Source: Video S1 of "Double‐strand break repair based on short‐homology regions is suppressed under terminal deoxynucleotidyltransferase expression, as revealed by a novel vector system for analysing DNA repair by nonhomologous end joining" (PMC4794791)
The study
The authors build a plasmid reporter (NAV) for repair of DNA double-strand breaks by nonhomologous end joining, and use it in cultured U2OS human osteosarcoma cells. The enzyme I-SceI cuts the plasmid at two sites, removing the mKate2 gene; rejoining the ends places the Venus gene under the promoter.

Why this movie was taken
To follow reporter fluorescence in live cells. The caption says only "time-lapse imaging of cell fluorescence"; the cells are most likely U2OS cotransfected with NAV and an I-SceI expression plasmid, but this is not stated. Red is mKate2 (intact plasmid), green is Venus (repaired plasmid); both together appear yellow. The grey image shows the cells themselves. Single panel, live in the dish on an LCV110 imaging system. A white arrow is drawn on the frames; its meaning is not explained. The printed clock runs from 12:00 to 001:18:30, read as 12 h to 1 day 18 h 30 min, about 30 min per frame; its zero point is not stated. Scale bar 100 µm.

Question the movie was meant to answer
What fluorescence do individual cells show, and does it change over time?

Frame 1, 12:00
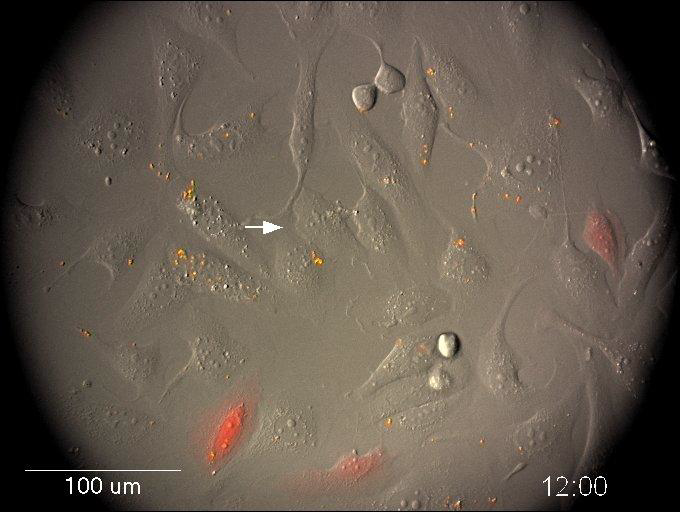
These are flat, adherent cells, most likely U2OS, carrying a plasmid that turns DNA repair into a change of fluorescent protein. An intact NAV plasmid expresses mKate2. If I-SceI is also present, it cuts out that gene, and nonhomologous end joining can then reseal the plasmid. In human cells generally, Ku caps the broken ends and DNA ligase IV with XRCC4 seals them. The promoter then drives Venus, which must be transcribed, translated and matured, so its glow lags behind repair. A transfected cell usually holds many plasmid copies, and mKate2 already made outlasts the cut, so one cell could show both proteins. The movie asks which protein each cell makes, and when.

At 12 h, three cells clearly contain mKate2 spread through their bodies, one much more strongly than the others, probably reflecting plasmid dose or onset of expression. They have expressed intact plasmid, but this does not show whether cutting has begun. No cell shows comparable diffuse Venus, including those near the arrow. Many cells hold small granules that signal in both channels; these are probably autofluorescent lysosomes or transfection aggregates, so I would not count them as repair. Most cells are spread, while a few are rounded, either dividing or detaching.

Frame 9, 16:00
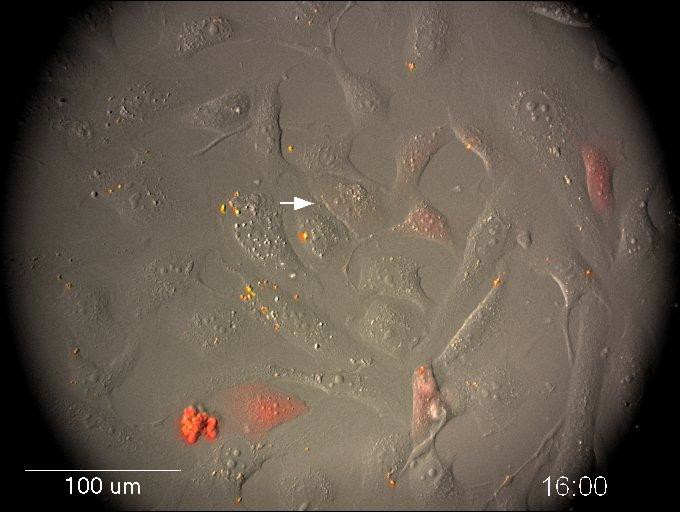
More cells are now making mKate2, so NAV plasmids have reached their nuclei and are being transcribed before any visible repair product. The cell at the arrow, which the arrow has followed since it was dark, becomes faintly mKate2-positive by 16 h, as do several neighbours, mostly from 15:30 onward. This staggered onset probably reflects when each cell got plasmid into its nucleus and built up enough matured protein to detect; in other cultured cells, mitosis often aids that entry. No cell shows clear diffuse Venus, so cutting and rejoining may already be under way, but their product is not yet detectable.

The brightest mKate2 cell stays spread until 15:30, then within half an hour contracts into a cluster of blebs, most likely apoptosis. Its protein looks brighter because it is packed into a smaller, thicker body, and its retention suggests the membrane has not fully ruptured. Transfection stress, heavy expression, light exposure or DNA damage could be responsible; the movie cannot separate them.

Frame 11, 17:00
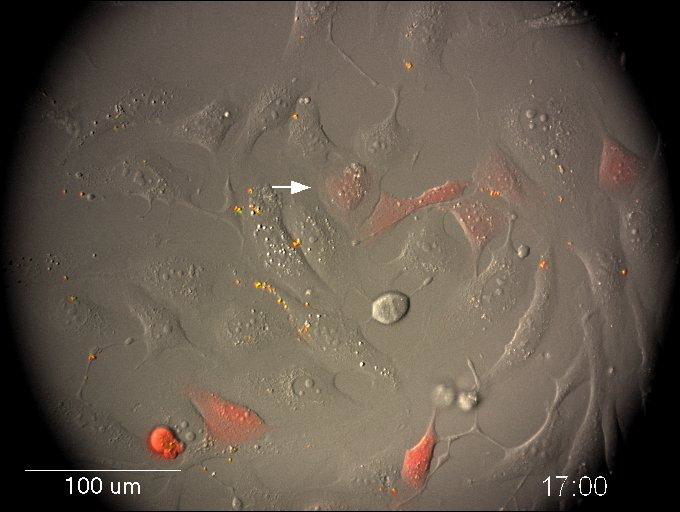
The transfected cells are now accumulating mKate2 from plasmid that is still intact. The arrow-marked cell goes from barely detectable to clearly mKate2-positive, and the group of positive neighbours beside it strengthens too, as does the cell near the lower edge. Some of these cells also become more compact, which concentrates their protein, but brightening across several differently shaped cells fits continuing synthesis and maturation. Diffuse Venus is still absent, so any repaired plasmid has not yet yielded detectable protein.

An unlabelled cell that was spread at 16:30 is round by 17:00, with a band across its middle and thin fibres still tethering it. This is probably mitosis, the band being aligned chromosomes, so at least part of the culture seems to be cycling despite the stress.

The dying mKate2 cell changes from many blebs to one smooth swollen sphere with a granular remnant, suggesting that blebs have merged or swollen as volume control fails. It still holds mKate2, so its membrane has not leaked extensively.

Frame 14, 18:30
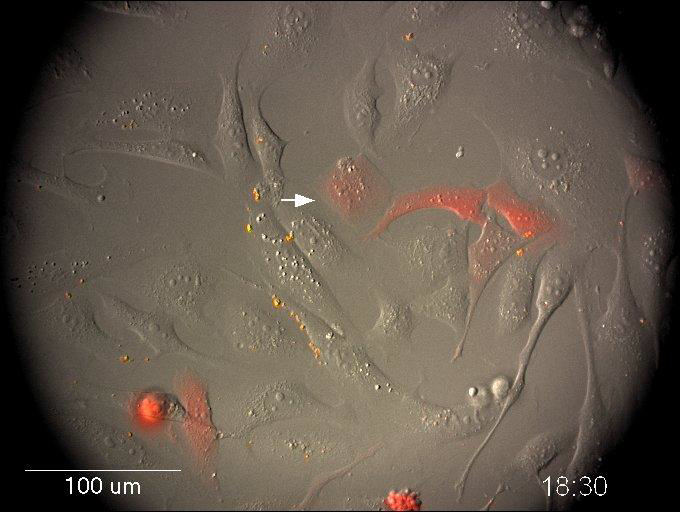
The rounded unlabelled cell completes division, confirming that it was in mitosis. By 17:30 it has become two bodies, and by 18:00 its probable daughters are flattening side by side as they rebuild adhesions. Neither shows mKate2, so breakdown of the nuclear envelope did not lead to visible expression here, perhaps because too little plasmid was present or too little time has passed.

The strongly mKate2-positive cell at the lower edge is still intact at 18:00 but a blebbed cluster at 18:30, as abrupt as the first death and again probably apoptosis. Two of the brightest expressers have now died, which hints that a heavy plasmid or protein load is harmful, though two cells cannot prove it. The first dead cell stays spherical and still retains mKate2.

In the group beside the arrow-marked cell, two cells brighten, partly by becoming more compact but probably also by continued synthesis. The marked cell also gains mKate2 steadily, by roughly 60% over the interval, without obvious shrinkage, so it is probably still making the protein. No cell shows diffuse Venus, so repair remains undetected.

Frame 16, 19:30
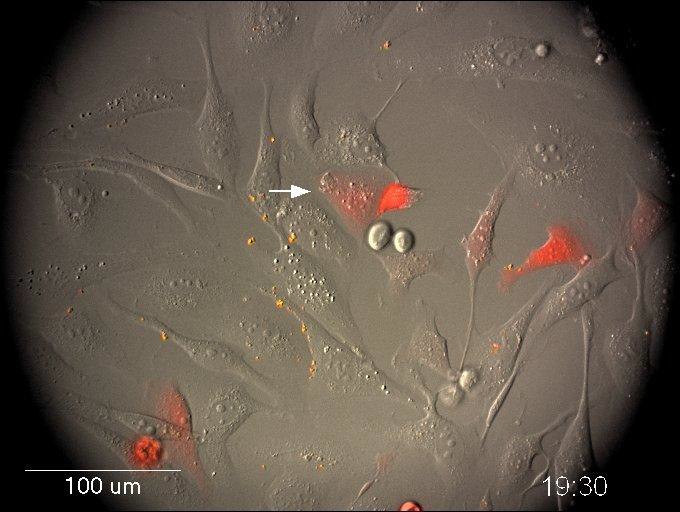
The transfected cells are moving and changing shape this hour, which affects how mKate2 should be read. The long, arched mKate2 cell still bridges the arrow-marked cell and its neighbours at 19:00. By 19:30 it has let go of that far side and pulled into a small, very bright body against the marked cell. Actomyosin contraction after loss of adhesion could do this; since its protein is packed into less area, the brightening need not mean new synthesis. It may be migrating or starting to die, though no blebs show yet. The marked cell, which stays spread, becomes clearly brighter in mKate2, so here continued synthesis is the better explanation.

The second dying cell goes from blebs to a smooth sphere by 19:00, repeating the first. The first stays a sphere of about the same size but develops a coarse, furrowed interior, still holding mKate2, so its contents are probably breaking down inside an intact membrane.

Two unlabelled round bodies appear beside the marked cell at 19:30; they could be fresh daughters or drifting detached cells. Diffuse Venus remains undetected.

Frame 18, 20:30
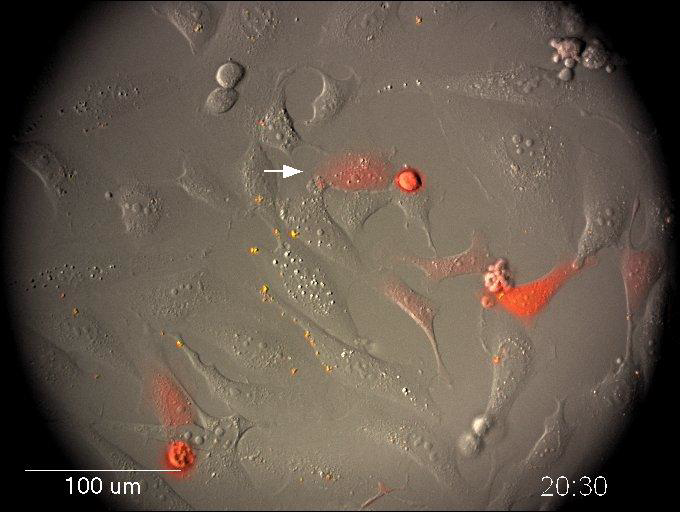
Apoptosis is now removing more transfected cells, and not only the strongest expressers. The compact mKate2 cell beside the arrow-marked one was dying rather than migrating: it is a blebbed cluster at 20:00 and a smooth sphere by 20:30. A weakly mKate2-positive, spindle-shaped cell rounds up at 20:00, still tethered by thin fibres, and becomes a cluster of blebs by 20:30. Its death weakens my suggestion that heavy expression is the cause; transfection, DNA damage or imaging stress remain possible.

Other cells continue cycling. The two round bodies beside the marked cell have flattened into adjacent unlabelled cells, so they were probably daughters. Another unlabelled cell rounds up by 20:00 and is two bodies by 20:30, most likely a division.

Two nearby cells become more clearly mKate2-positive, extending the staggered onset. The marked cell stretches sideways yet keeps the same mKate2 brightness, so it probably contains more protein in total. The brightest surviving cell shifts slightly toward a mixed signal, possibly early Venus, but dead cells shift similarly, so repair remains unproven.

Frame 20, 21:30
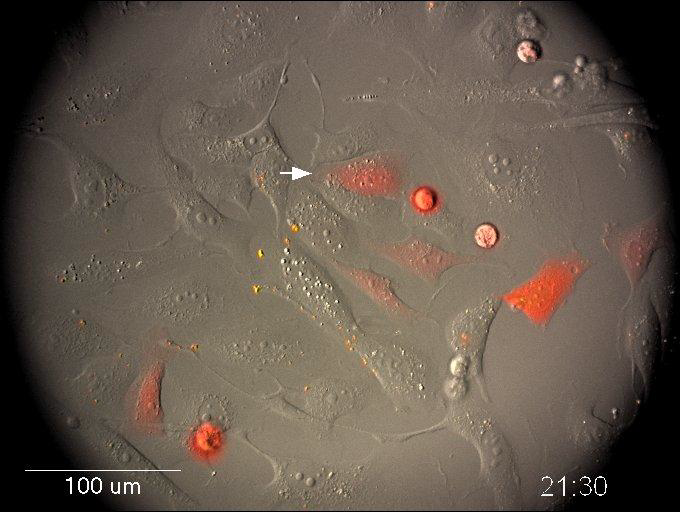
The dying cells are passing from active blebbing into swelling, while the living cells still show only mKate2. Two weakly mKate2-positive clusters, one beside the brightest living cell and one near the upper edge, draw their blebs in by 21:00 and are smooth spheres with granular contents by 21:30. Blebbing needs actomyosin contraction, so its end probably reflects falling ATP and failing volume control. Both keep mKate2, so their membranes still hold large proteins. The earlier sphere beside the arrow-marked cell has moved away from it, as expected once adhesion is lost.

The unlabelled pair near the top flattens by 21:00, supporting division; no mKate2 is apparent there.

The marked cell stays spread and becomes slightly brighter as it grows more compact, so new synthesis is uncertain. The brightest living cell draws in its long process without blebbing. Its slightly mixed signal does not clearly progress, which weakens the case for early Venus; repair remains undetected.

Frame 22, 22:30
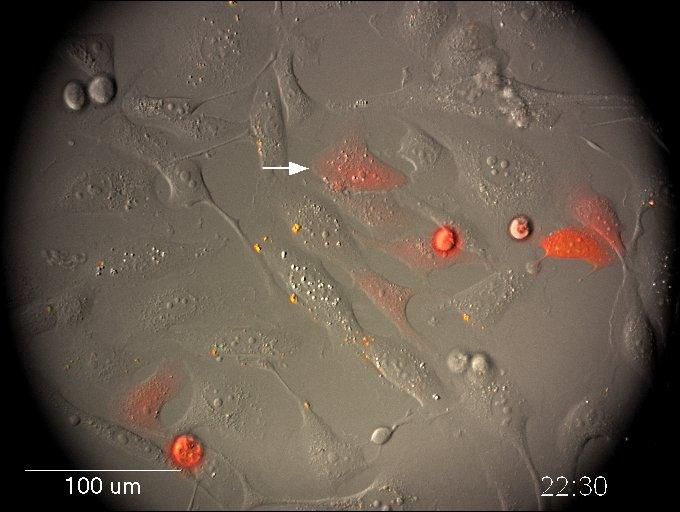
The brightest living mKate2 cell is migrating: its trailing side draws into a concave edge by 22:00, and by 22:30 it lies crescent-shaped against the weaker mKate2 cell near the field edge. Such retraction normally uses actomyosin contraction with release of rear adhesions. The balance of its signal does not move further toward Venus, and a nearby dead cell shows much the same balance, so early Venus, and with it rejoined plasmid, stays unproven.

The marked cell spreads upward without losing mKate2 and shows no Venus. A neighbour just below it becomes faintly mKate2-positive, so expression is still starting in some cells.

Unlabelled paired round bodies appear at the left at 22:00 and, higher up, at 22:30; these are probably divisions. The dying sphere near the upper edge is a blurred mKate2-tinted body at 22:00 and no longer recognisable at 22:30, so it has probably lifted off. The unlabelled blebbed corpse beside it, already dead an hour or more earlier, now lies as debris across a living cell, so death does not require visible mKate2 expression.

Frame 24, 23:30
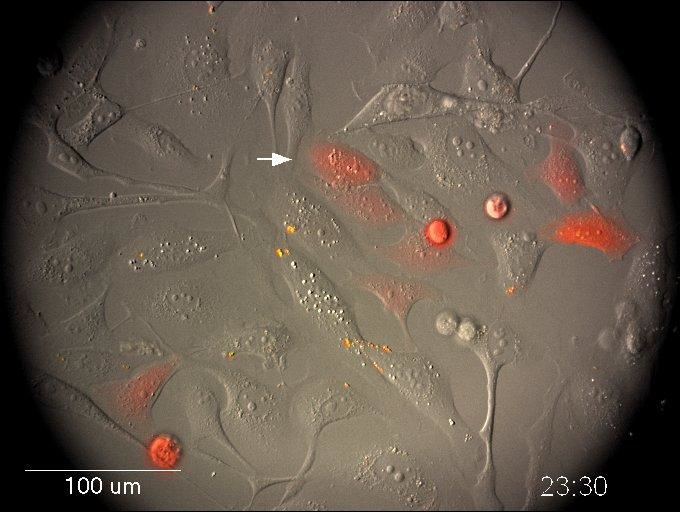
The marked cell is probably starting to make Venus. Having shown none through 22:30, it gains a weak diffuse Venus signal at 23:00 that grows by 23:30, while adjacent mKate2 cells stay without it. Equally strong mKate2 in this same cell at 21:30 came with no Venus, so bleed-through is an unlikely explanation; the signal is still small enough to need confirmation. The cell also draws in to a smaller oval and its mKate2 looks stronger, probably largely because the protein is packed more thickly. The neighbour below it is now clearly positive without comparable shrinkage, which argues better for continuing synthesis.

The brightest mKate2 cell stays alive and motile. It spreads from its crescent into a broad, compact body by 23:00, then stretches sideways by 23:30, while the weaker cell it lay against separates. This shape cycling without blebbing fits actin-driven protrusion with turnover of adhesions. Its slightly mixed signal does not clearly grow.

The round pair at the upper left is gone by 23:00, with spread cells in its place, fitting division. The pair lower in the field stays round, so those are more likely detached or dying cells. The dead spheres still hold mKate2.

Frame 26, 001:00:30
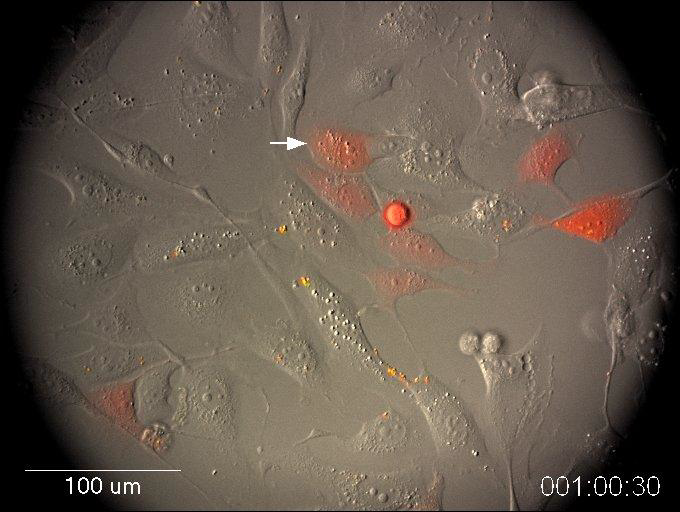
Two dead cells now lose their mKate2 abruptly, most likely because their membranes finally rupture, a late step of apoptosis often called secondary necrosis. The weakly positive sphere near the brightest living cell is a crumpled, unlabelled remnant by 24:00, and the strongly positive sphere at the lower left follows by 24:30. A soluble protein would diffuse out within such a gap, and the collapse of both bodies alongside signal loss argues against bleaching. The sphere near the marked cell still holds mKate2, so rupture timing varies between cells.

The first remnant lies against a granular, unlabelled neighbour, whose outline surrounds similar refractile bodies by 24:30. It may be engulfing the remnant, but overlap would look the same.

The marked cell stays compact with little change in mKate2, but its weak Venus signal keeps growing relative to mKate2, which strengthens the case that rejoined plasmid is being expressed. The brightest living cell contracts into a wedge without blebbing, its mixed signal no stronger, so repair in that cell remains unproven. The unlabelled round pair stays round, further supporting detachment or death.

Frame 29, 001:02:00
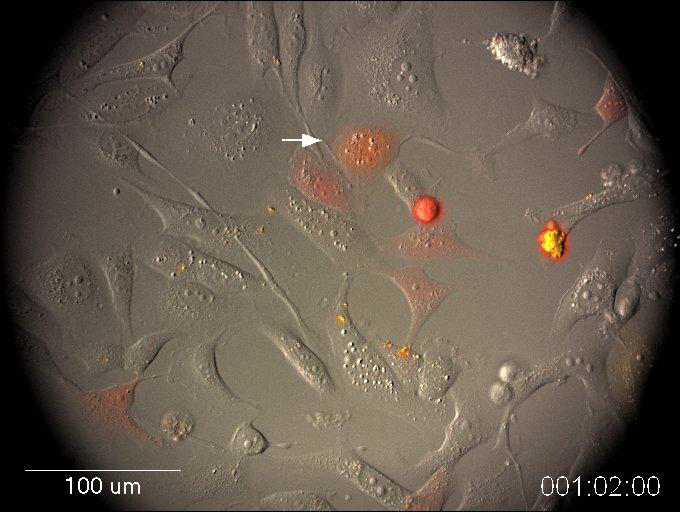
The marked cell is now clearly making Venus. Its diffuse signal shifts steadily from mainly mKate2 at 24:30 to an evident mixture by 25:30-26:00, while adjacent mKate2 cells do not shift. Compaction alone should not change that balance, so some plasmid copies have probably been cut, rejoined and expressed. Its mKate2 does not fall, so the protein is persisting or uncut copies are still being expressed; rejoining itself must have come earlier. A second living cell with a diffuse mixed signal appears at the dim right edge by 26:00, so it probably carries repaired plasmid too.

The brightest cell dies abruptly, becoming a blebbed cluster at 25:00 and a compact body with a strong mixed signal by 25:30. The sphere near the marked cell stays mainly mKate2, so death alone does not readily explain this. The earlier mixed signal may have been real Venus, although saturated mKate2 and autofluorescence remain possible.

Two unlabelled cells round up at 25:00, and spread cells replace them by 25:30 and 26:00, probably after division. Another, near the upper edge, collapses into blebs.

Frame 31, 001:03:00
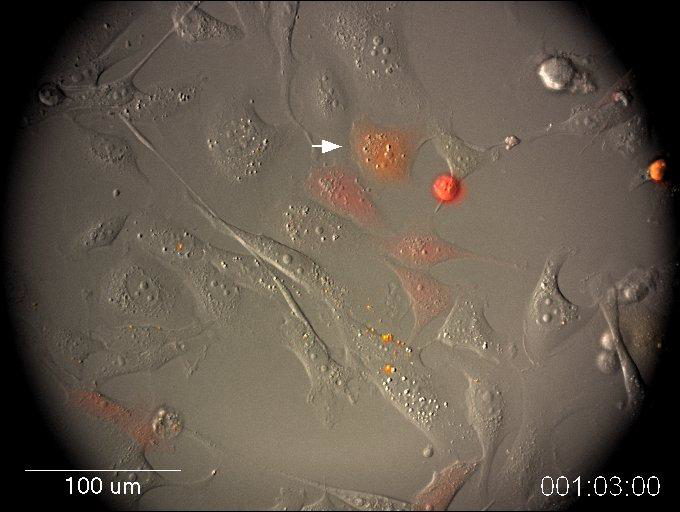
The marked cell keeps gaining Venus relative to mKate2, which strengthens the case that it carries rejoined plasmid. Its mixed signal moves further toward Venus while it spreads from a rounded body into a broader polygon, so compaction cannot explain the shift. Its mKate2-positive neighbours receive the same imaging but stay mKate2-dominated. Its own mKate2 stays about as strong as before, so the change comes from added Venus rather than from mKate2 fading after cutting.

A cell between the marked cell and the dead mKate2 sphere acquires a faint, diffuse Venus-like tint by 26:30, which persists as it spreads by 27:00. It has little obvious mKate2, so its plasmids may have been cut before much mKate2 accumulated, but the signal is too weak to be sure.

The dead, mixed-signal cell rounds into a sphere by 26:30 and shifts to the field edge by 27:00, probably dragged by the retracting neighbour it adheres to; dim edge illumination makes its later balance unreliable. The unlabelled blebbed cell near the upper edge likewise swells into a smooth body.

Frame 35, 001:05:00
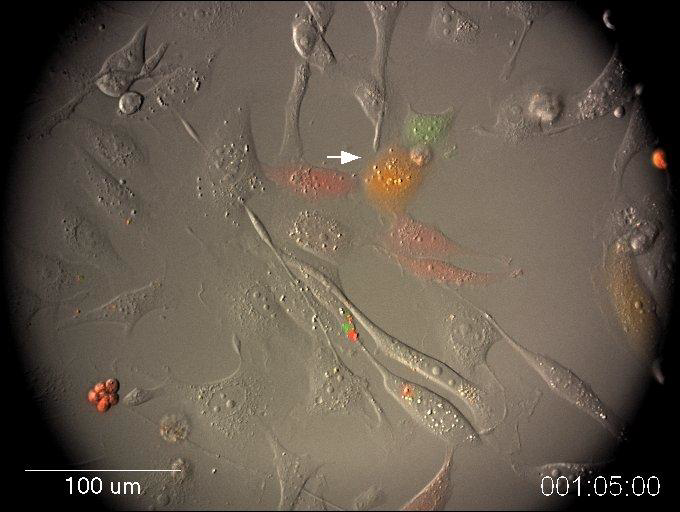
Living cells with Venus now number three, so end joining is being reported in more than one cell. The faint cell beside the marked one brightens steadily from 27:00 to 29:00 through several shape changes, with little visible mKate2. Its plasmids were probably cut before much mKate2 built up, then rejoined. The marked cell gains Venus faster than mKate2 and its mKate2 does not fall, so uncut copies are probably still being expressed; its mKate2-positive neighbours do not shift, arguing against an imaging cause. The mixed cell at the right edge, visible since 26:00, extends further in with the same balance of the two proteins; better illumination there exaggerates its brightening, but it probably also carries repaired plasmid.

The dead mKate2 sphere loses nearly all its signal by 27:30, leaving a granular remnant against the marked cell, consistent with membrane rupture. At the lower left, a spread mKate2 cell is lost from view by 27:30, and an mKate2-positive blebbed cluster appears near there at 28:30, possibly the same cell undergoing apoptosis.

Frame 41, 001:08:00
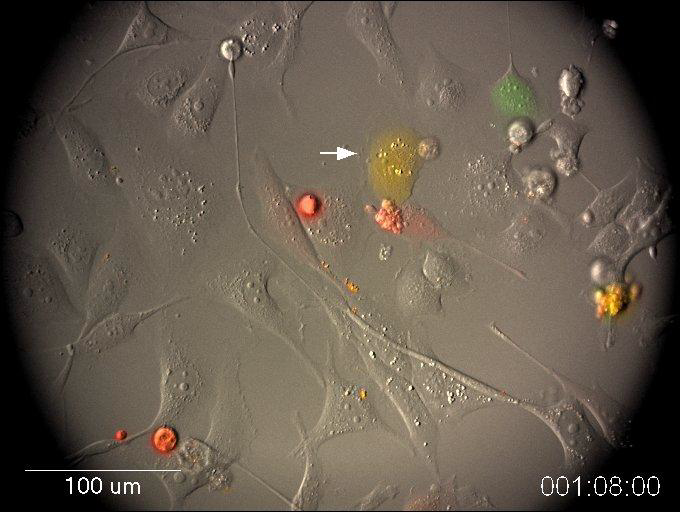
Rejoined plasmid accounts for a growing share of expression in the marked cell: its diffuse signal moves steadily from mKate2-weighted at 29:00 to nearly even by 32:00, while its living mKate2 neighbours stay mKate2-dominated. Venus rises by about half while mKate2 shows no clear fall, so new Venus drives the shift and mKate2 is either long-lived or still supplied by uncut copies. The Venus-only cell migrates away, changing shape without gaining visible mKate2, so its state looks stable.

Death strikes cells with and without Venus. The mKate2 cell beside the marked one blebs by 29:30 and is a smooth sphere by 30:30; one of the mKate2 pair below blebs at 32:00. The mixed-signal cell near the right edge contracts, then blebs at 31:30, still carrying both proteins. Visible Venus therefore does not ensure survival.

Unlabelled cells keep dividing: one below the mKate2 pair has drawn into a thick spindle at 31:00, is two round bodies by 31:30 and is flattening by 32:00. Another spindle-shaped cell turns faintly mKate2-positive around 30:30, suggesting late onset.

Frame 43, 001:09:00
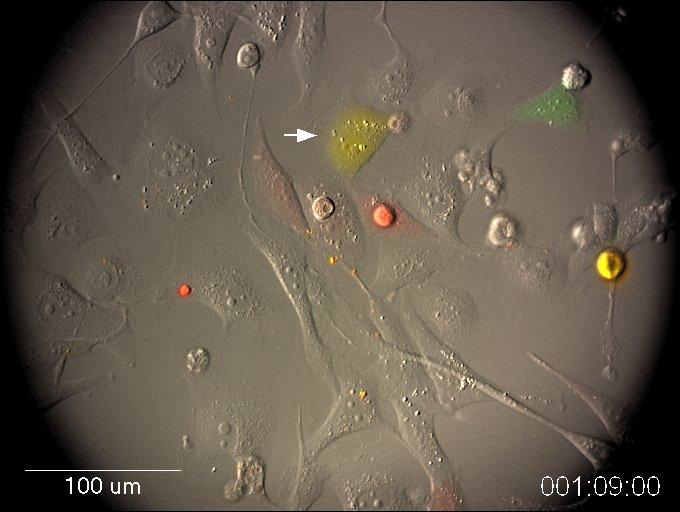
Expression in the marked cell continues to shift toward its rejoined plasmid: its signal approaches an even balance by 33:00 as the cell draws away from the mKate2 cells below. Venus is still rising while mKate2 changes little, so new Venus rather than loss of mKate2 explains most of this. The Venus-only cell changes shape repeatedly without gaining visible mKate2.

The dying cells continue through the same late stages whichever protein they carry. The mKate2 cell below the marked one and the mixed-signal cell near the right edge go from blebs to smooth spheres by 33:00, still holding their proteins. The older mKate2 sphere becomes an unlabelled granular body between 32:30 and 33:00, probably by membrane rupture, about 3.5 h after it first blebbed. The sphere at the lower left apparently does the same, about 4.5 h after blebbing, yet a small mKate2-positive fragment near it stays bright, perhaps a separately sealed apoptotic body.

The unlabelled daughters below the mKate2 pair separate and flatten, completing their return to adhesion. Several unlabelled cells near the Venus-only cell, already rounded and lumpy at 32:00, are blebbed clusters by 33:00, so death is not confined to visibly transfected cells.

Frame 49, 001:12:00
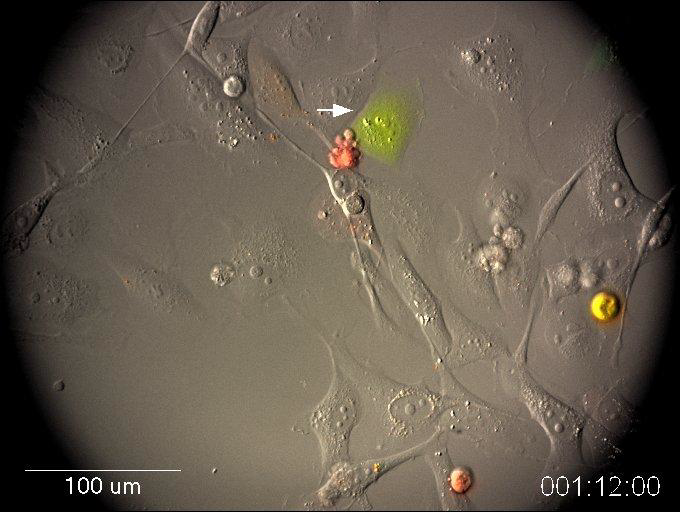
The marked cell now expresses more and more of the rejoined plasmid: its diffuse signal passes an even balance around 34:00 and is Venus-weighted by 36:00. It stays spread and motile, so packing cannot explain the shift. Its Venus rises by about half over the interval while mKate2 does not measurably decline, so synthesis of Venus continues on top of mKate2 that is either stable or still being made. The faint mKate2 spindle beside it shifts steadily toward a mixed signal from 34:00 with no matching loss of mKate2, so it is probably also beginning to make Venus, though the signal is weak. The Venus-only cell migrates into the dim field edge, so its fading cannot be read as lost expression.

Apoptosis takes two more mKate2 cells. The one near the lower edge blebs at 34:30 and is a smooth sphere by 36:00. The spread cell beneath the dead mKate2 sphere abruptly contracts into blebs at 35:30, probably carrying that sphere along. The dead mixed-signal sphere still retains both proteins 4.5 h after it first blebbed, so rupture is not on a fixed timer, whereas the small mKate2 fragment loses its visible signal by 34:30.

